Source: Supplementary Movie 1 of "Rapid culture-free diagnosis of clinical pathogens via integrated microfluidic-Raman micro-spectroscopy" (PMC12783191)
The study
The authors build a microfluidic device that removes salt from a liquid sample and then passes it over electrodes, where an alternating (AC) voltage is meant to act on microbes by dielectrophoresis (a force on cells in a non-uniform electric field). Microbes are then identified by single-cell Raman spectroscopy.

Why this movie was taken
It is part of testing the chip with few bacteria. Live E. coli expressing red fluorescent protein (RFP), about 50 CFU/ml, flow over the interdigitated electrode (IDT) array, whose electrodes are 20 µm wide. Cells should appear as small bright dots in this greyscale fluorescence view. Voltage 20 V; the caption gives the flow rate as 200 mL/min, almost certainly 200 µl/min. AC power is turned on at the beginning of the recording and off at the end. Single view, described as real time; no clock or labelled scale bar. The white line and tick at the bottom are not explained.

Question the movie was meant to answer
How do bacteria carried by the flow behave at the electrode array while the AC power is on, and when it is turned off?

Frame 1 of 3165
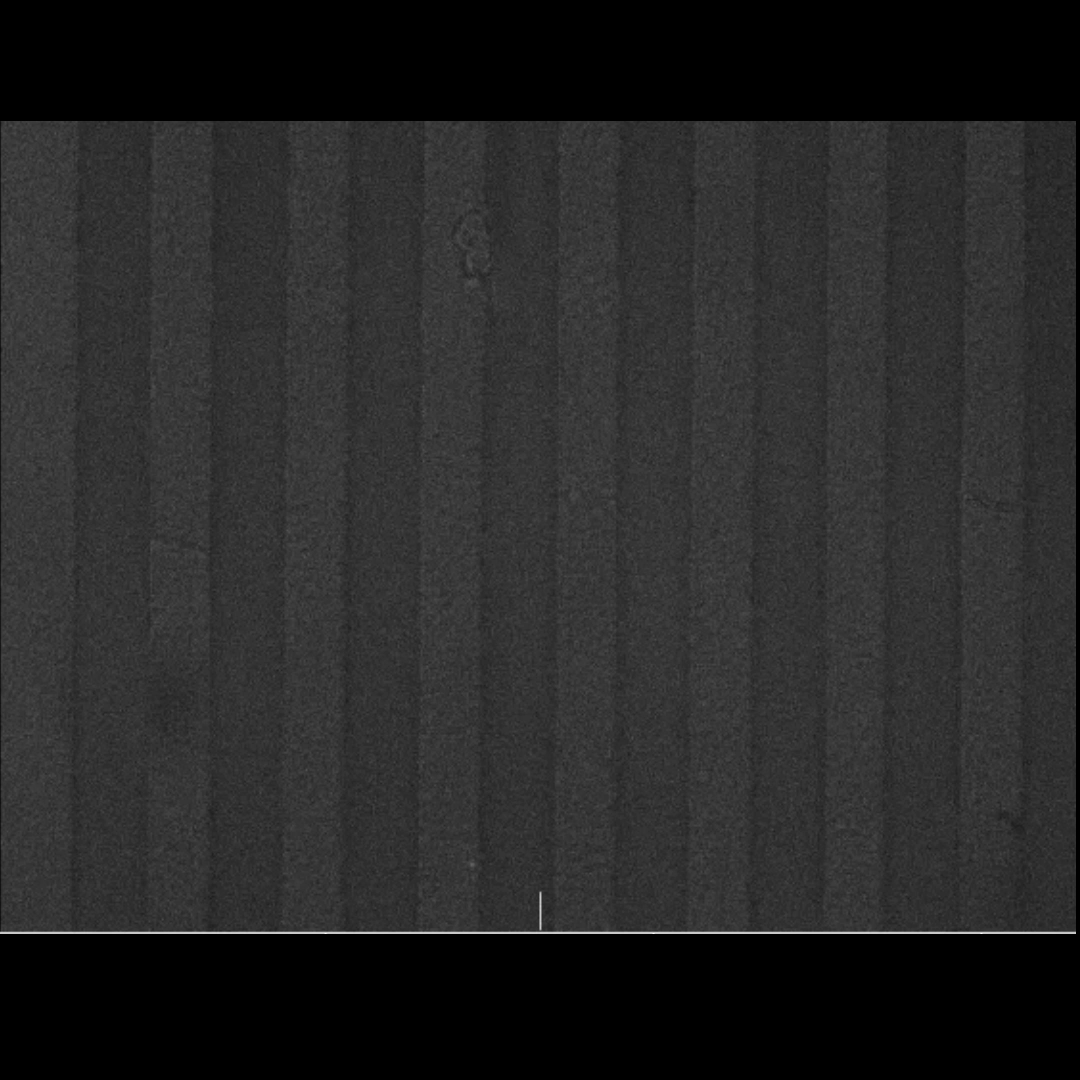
The E. coli here are passive passengers in a contest between flow drag and an electric force on their polarizable bodies. Each cell, typically 1 by 2 µm, has an ion-rich, conductive cytoplasm inside an insulating membrane. In low-salt medium, an AC field of suitable frequency polarizes an intact cell more strongly than the surrounding liquid and pulls it toward the steepest field, usually at electrode edges (positive dielectrophoresis). In salty medium that attraction weakens or reverses, which is why the chip desalts first. Cytoplasmic RFP marks where a cell is; it does not report the field or, by itself, viability.

The test is whether sparse cells are held against the flow while power is on, and whether they leave when it goes off, as expected if the field rather than adhesion holds them.

For now the array looks essentially empty: the alternating stripes of electrode and gap carry no clear bright cell. One faint speck low on a stripe could be a dim cell or debris, and the irregular ring-shaped patch higher up is far too large for a single bacterium. Emptiness fits the dose: 50 CFU/ml at 200 µl/min delivers only about ten culturable cells per minute to the whole chip. The caption says power comes on about now, but nothing here shows it acting.

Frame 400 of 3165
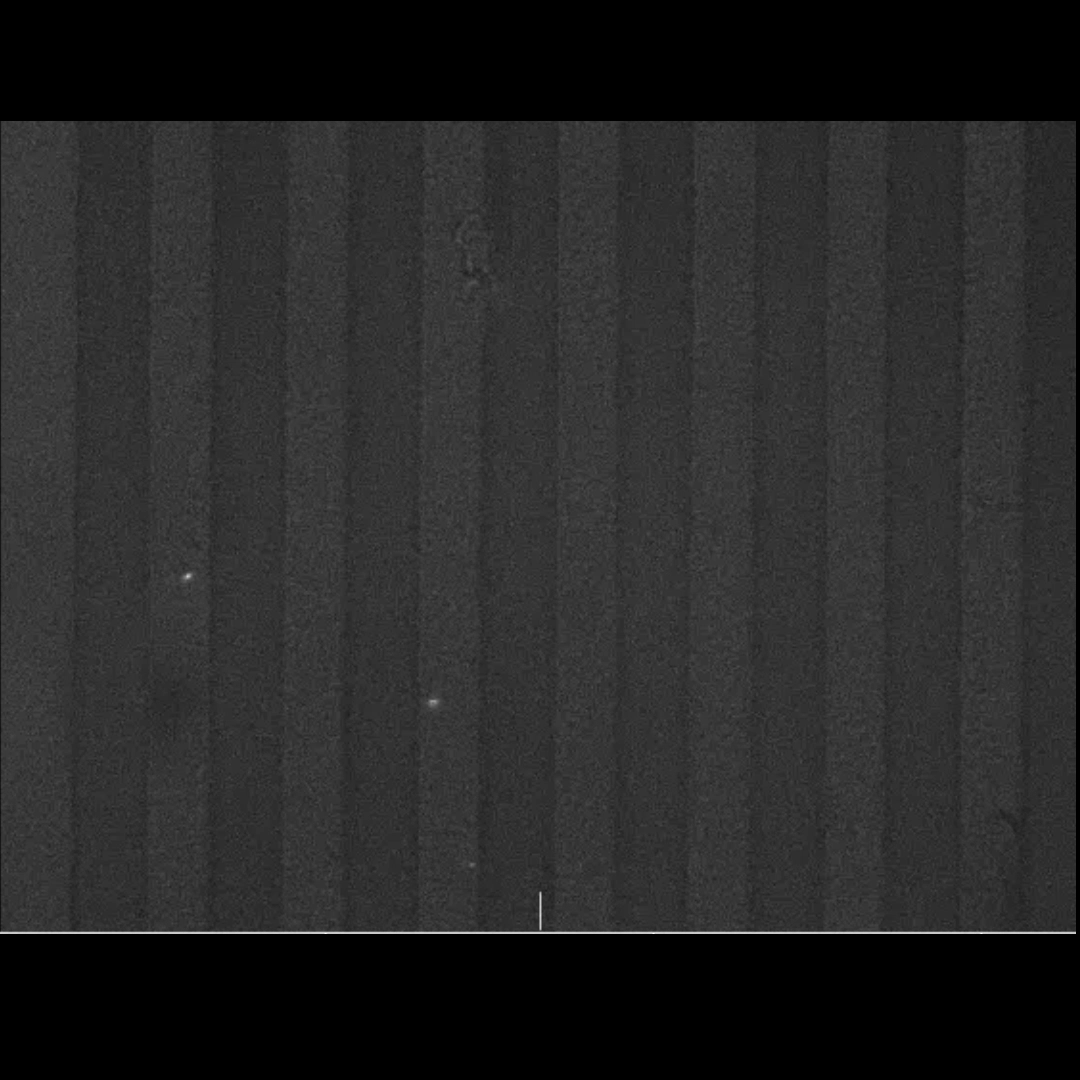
Two E. coli have now been stopped by the array, and the flow no longer carries them off. The first appears at frame 157 at the edge of a lighter stripe and stays there through frame 217. By frame 223 what is probably the same cell lies about 11 µm away inside that stripe, though a replacement cannot be excluded, and it then holds its place and slanted orientation through frame 400. The second, two stripes away by frame 229, stays in one small area but wobbles by a few micrometres.

At this flow rate a free cell should probably cross the view far faster than that, so something is opposing drag. Positive dielectrophoresis with power on fits, and the wobble suggests a soft electrical trap rather than firm sticking. Neither cell now sits exactly on a stripe edge, where the field should be steepest, so the local trap is less simple than the edge picture. Adhesion remains possible until power-off.

The faint speck has not moved since the start, so it is debris or an already stuck cell, not a new capture.

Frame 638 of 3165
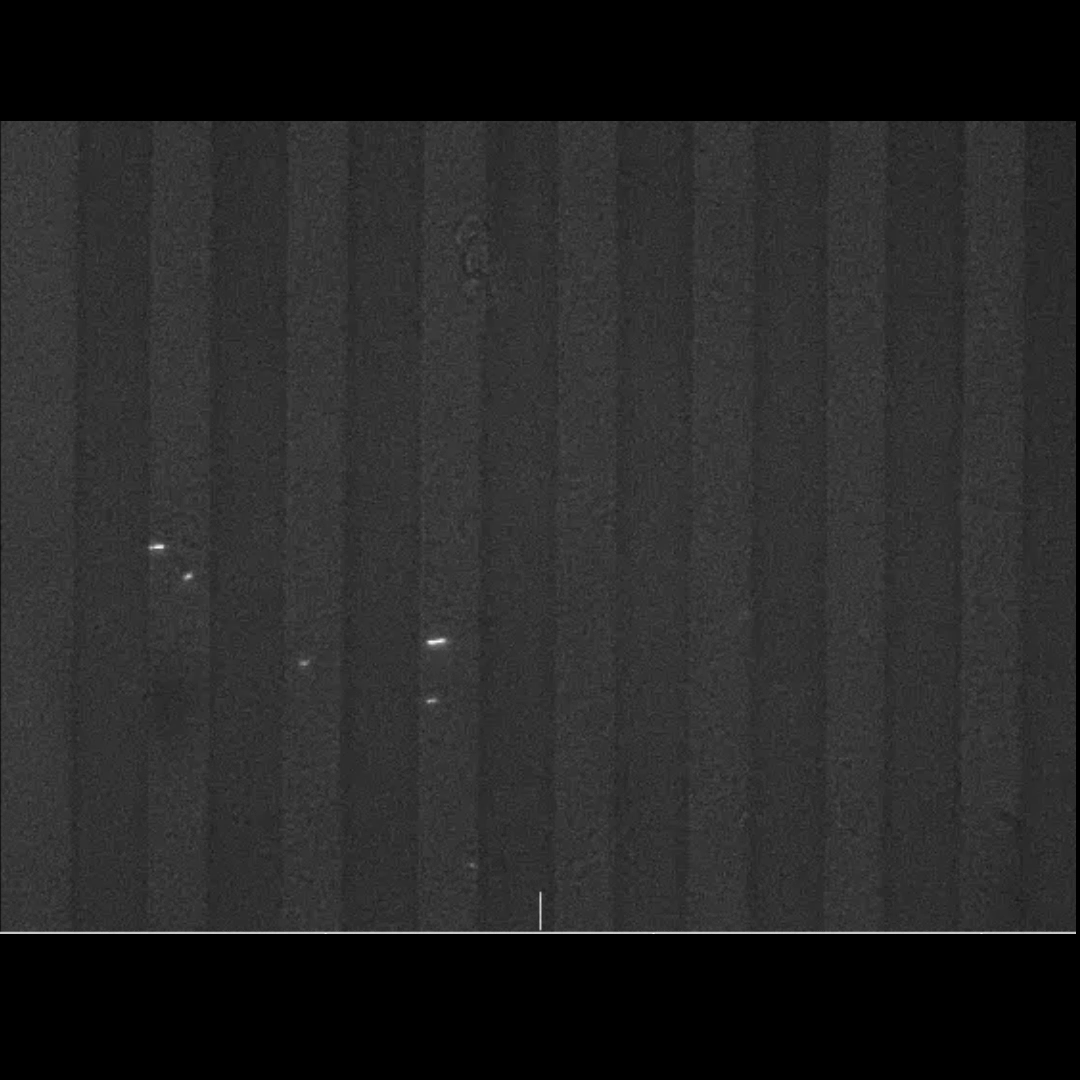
The array is accumulating E. coli, but it does not keep every cell it touches. Three more are held and neither earlier one has been lost: a bright, long rod stops near the wobbling cell by frame 511, a second settles at a stripe edge by frame 529, and a dimmer one joins the stripe between by about frame 600, then shifts a few micrometres along it. They appear away from existing cells, so this is arrival, not division.

A fourth cell is caught and lost. It touches the third occupied or empty stripe from the first-cell side at frames 409 to 415, moves to that stripe's far edge, and by frame 433 is over the next stripe, where it jitters by several micrometres for about 40 frames. At frame 481 a faint spot lies three stripes further on, and then nothing. Successive electrodes therefore slow a passing cell before drag wins, and these steps show that the flow runs from the first cell's side.

The two clearest newcomers lie nearly across the stripes, as expected if the field aligns their long axes, though flow could do this too. The first cell has stayed fixed in position and tilt, so it may have adhered. The longest rod could be an elongated or dividing cell, or two end to end.

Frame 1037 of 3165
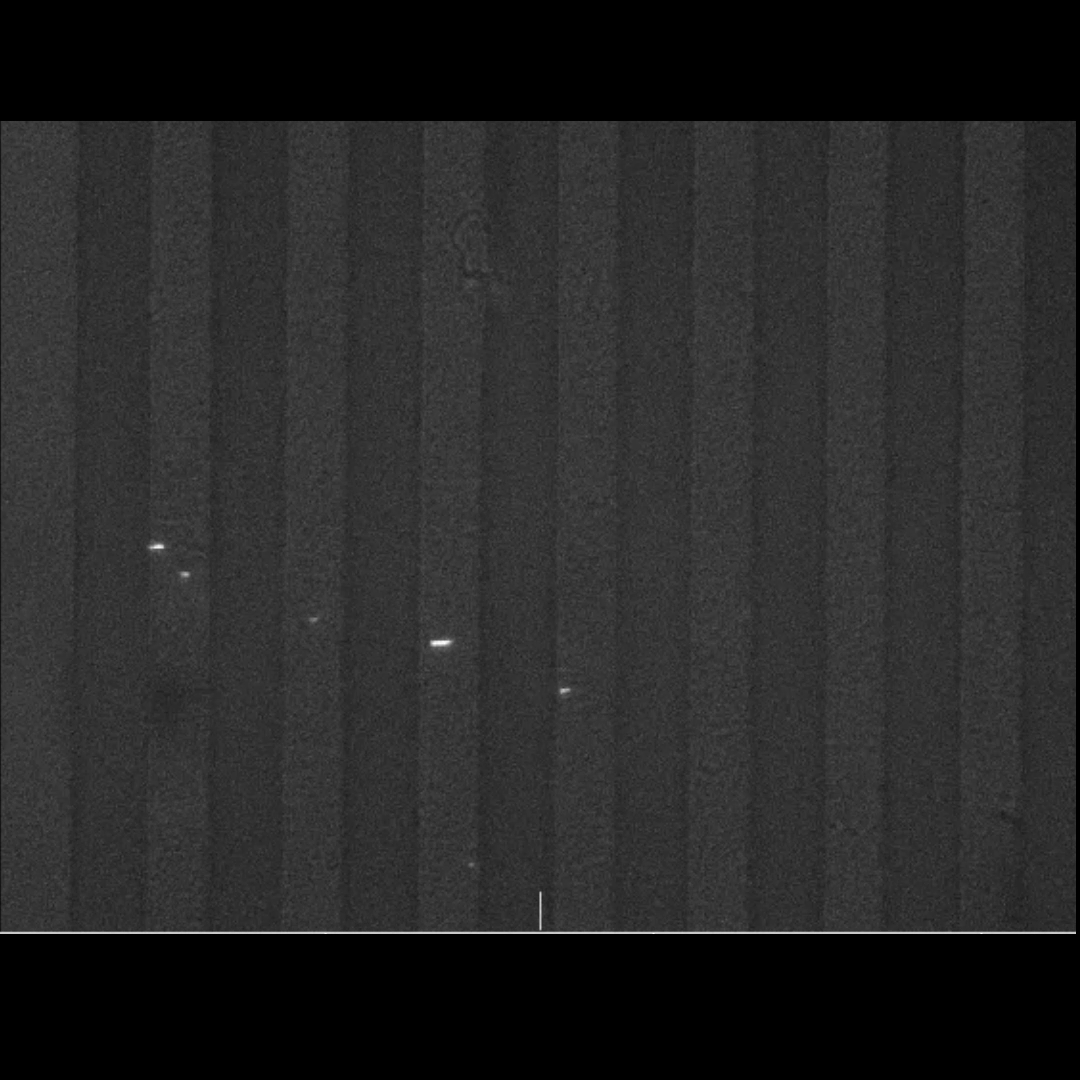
The trap holds the E. coli softly, confining them without pinning most of them. The longest rod moves nearly half an electrode width across its stripe and back, staying roughly crosswise. The dimmest slides about 13 µm along its stripe, mostly between frames 904 and 971. Field strength should vary little along a straight electrode, so sliding that way probably meets little electrical resistance. Steady flow alone would not reverse a cell, so field-driven fluid swirls or swimming may contribute.

Hold on one cell fails: the wobbling cell beside the long rod drifts inward and is gone by frame 837, when a cell sits at the near edge of the adjacent stripe at almost the same level. Probably drag dislodged it and the next electrode recaptured it, though loss plus a new arrival looks the same. The count stays at five.

The first cell, which I thought might have adhered, has now shifted by a micrometre or so and lost its slant, weakening that idea. The cell at the stripe edge beside it is now the steadiest.

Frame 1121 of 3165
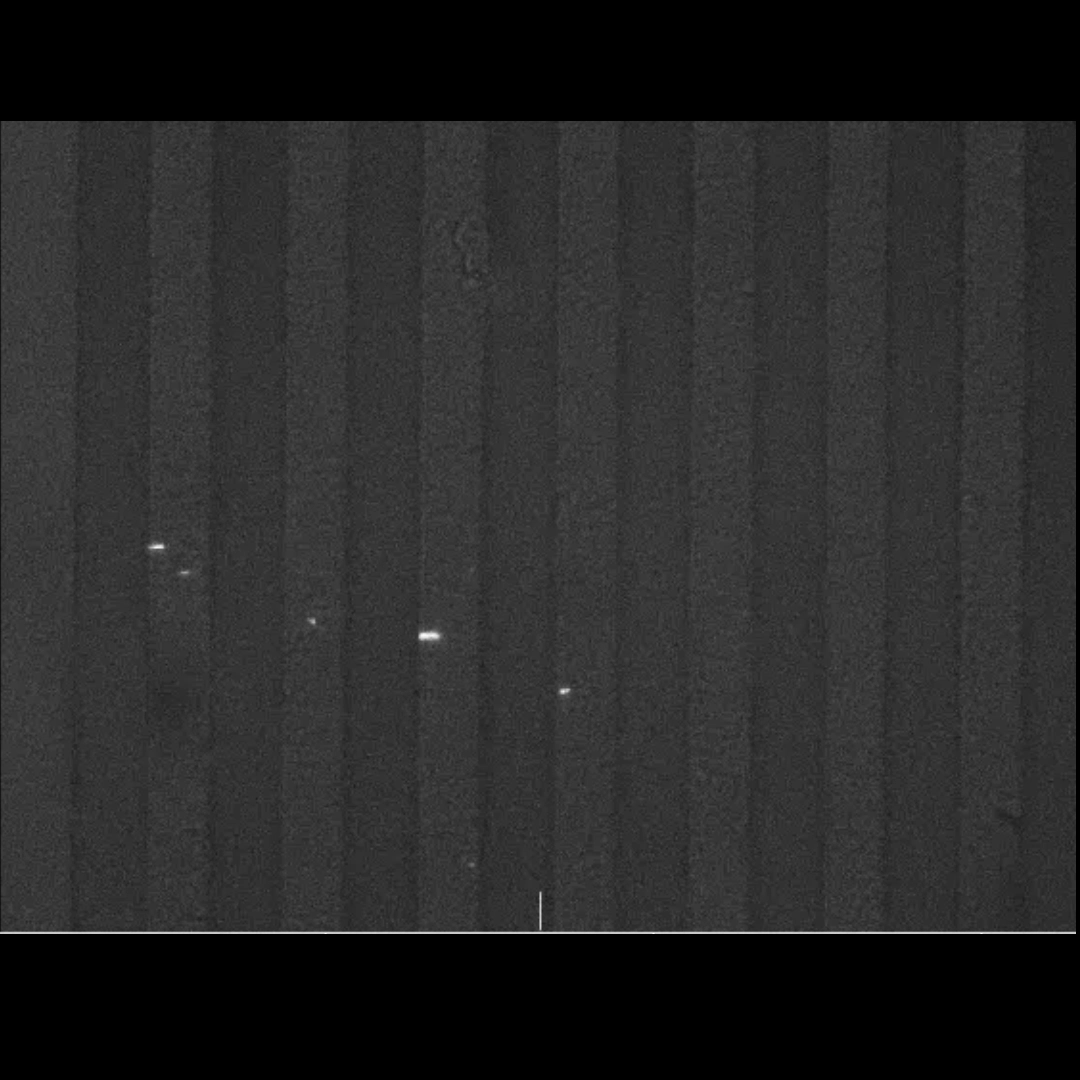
The trap keeps all five E. coli over this short interval, and the longest rod settles against an electrode edge. It shifts about 3 µm across its stripe between frames 1045 and 1051, until one end meets the edge. It then keeps that crosswise position, barely moving along the stripe until frame 1105, and steps about 1.5 µm lengthwise by frame 1111. A cell that is firmly placed across the stripe but can jump along it fits a field that is steep across the stripes and nearly uniform along them.

Three of the five cells now lie at the same side of their lighter stripes, which brings the pattern closer to the edge-trapping picture I doubted earlier. Symmetric electrodes should attract cells to both edges, so the flow probably biases which one holds them, though three cells are few. The two mid-stripe cells barely move but change apparent outline slightly, probably by pivoting or shifting in depth. No new bright cell arrives, which is unremarkable at this dose.

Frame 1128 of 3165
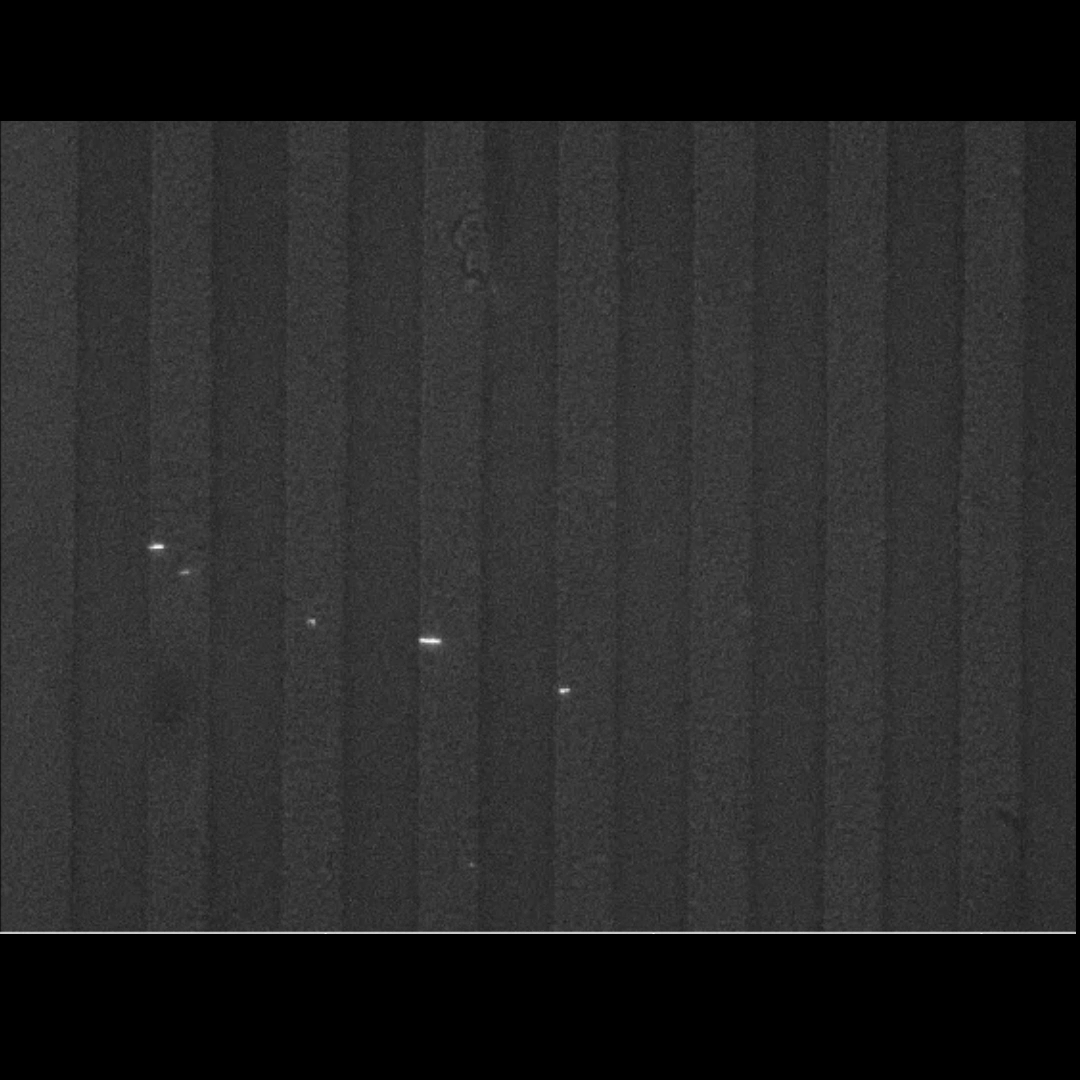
The trap still holds all five E. coli at their electrodes, and only the longest rod moves. It slips about 1.5 µm along its stripe within a few frames, back to where it lay before its previous lengthwise step, with one end still at the edge and its body still crosswise, while the other four cells keep their places. Because its neighbours and the stuck speck stay put, this is motion of that cell over the array.

The direction fits a trap that restrains cells strongly across the edge and weakly along it, so a small sideways push from local flow or swimming could move the rod either way. However, the whole picture changes texture at the same moment, so a video refresh could make a gradual slide look sudden.

The unexplained tick also disappears, but it has blinked like this since early in the recording and no cell is released, so nothing here indicates that power is off.

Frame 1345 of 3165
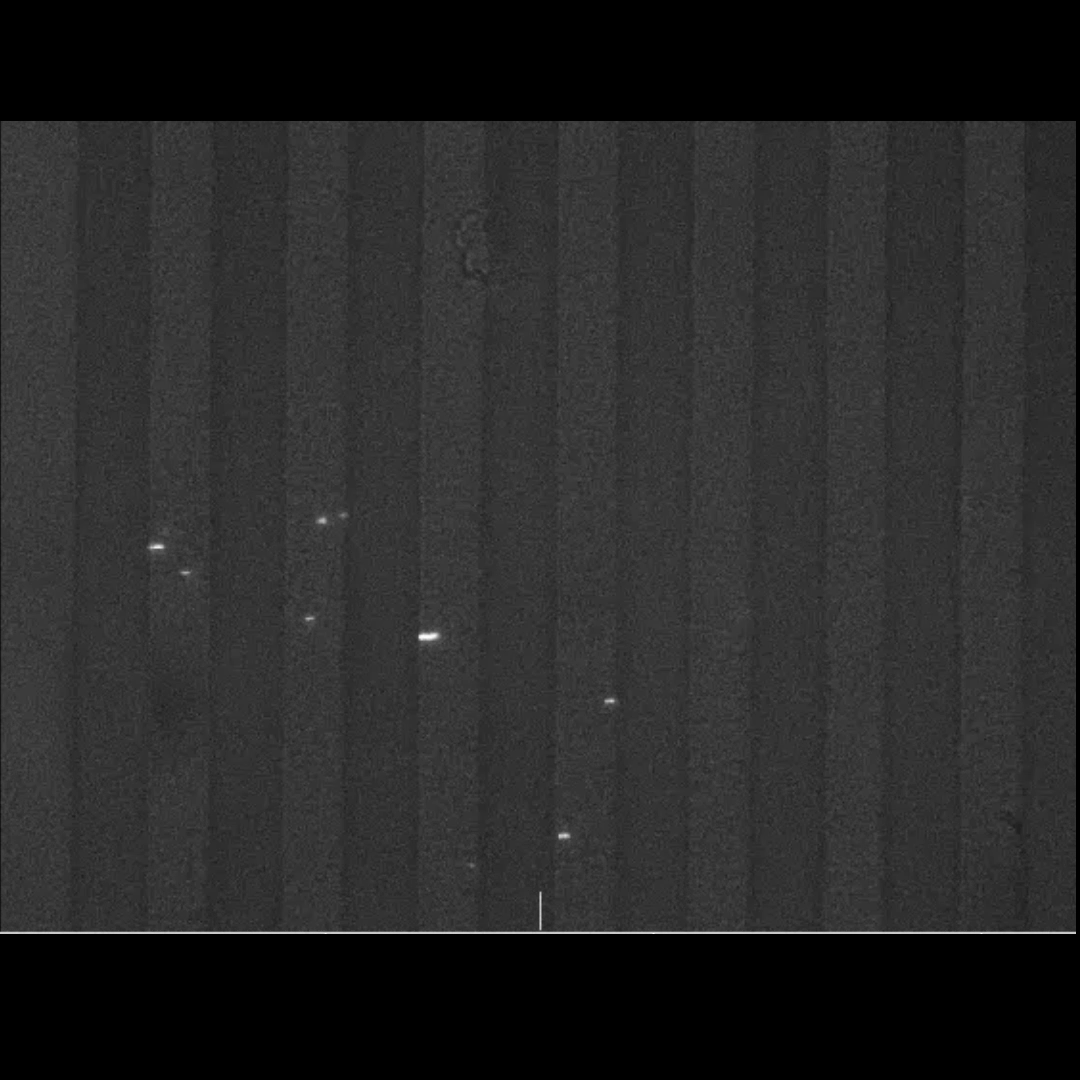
The array gains two E. coli while loosening its grip on one. By frame 1243 one cell stops at the far edge of the second occupied stripe. The other needs three electrodes to stop: it is over the second stripe at frame 1243, over the third at 1249 to 1255, and at the near edge of the fourth from about 1255, where it stays. This direct sequence shows release and recapture, with flow from the first-stripe side.

The far-edge cell moves about 7 µm inward by frame 1309. A faint spot then appears where it first stopped, either another cell or a blended image of the same one. A very dim spot at the far edge of the third stripe could be one more cell, out of focus or poorly fluorescent.

The former edge cell of the fourth stripe leaves after frame 1291 and crosses about 15 µm to the opposite edge by about 1321, without escaping. Cells on different stripes move in opposite directions, which steady drag alone cannot explain; field-driven swirls or swimming probably contribute. Cells have now used both edges, so my one-sided pattern no longer holds.

The longest rod tilts, slides about 3 µm along its stripe and returns past its start, again showing weak restraint along that axis.

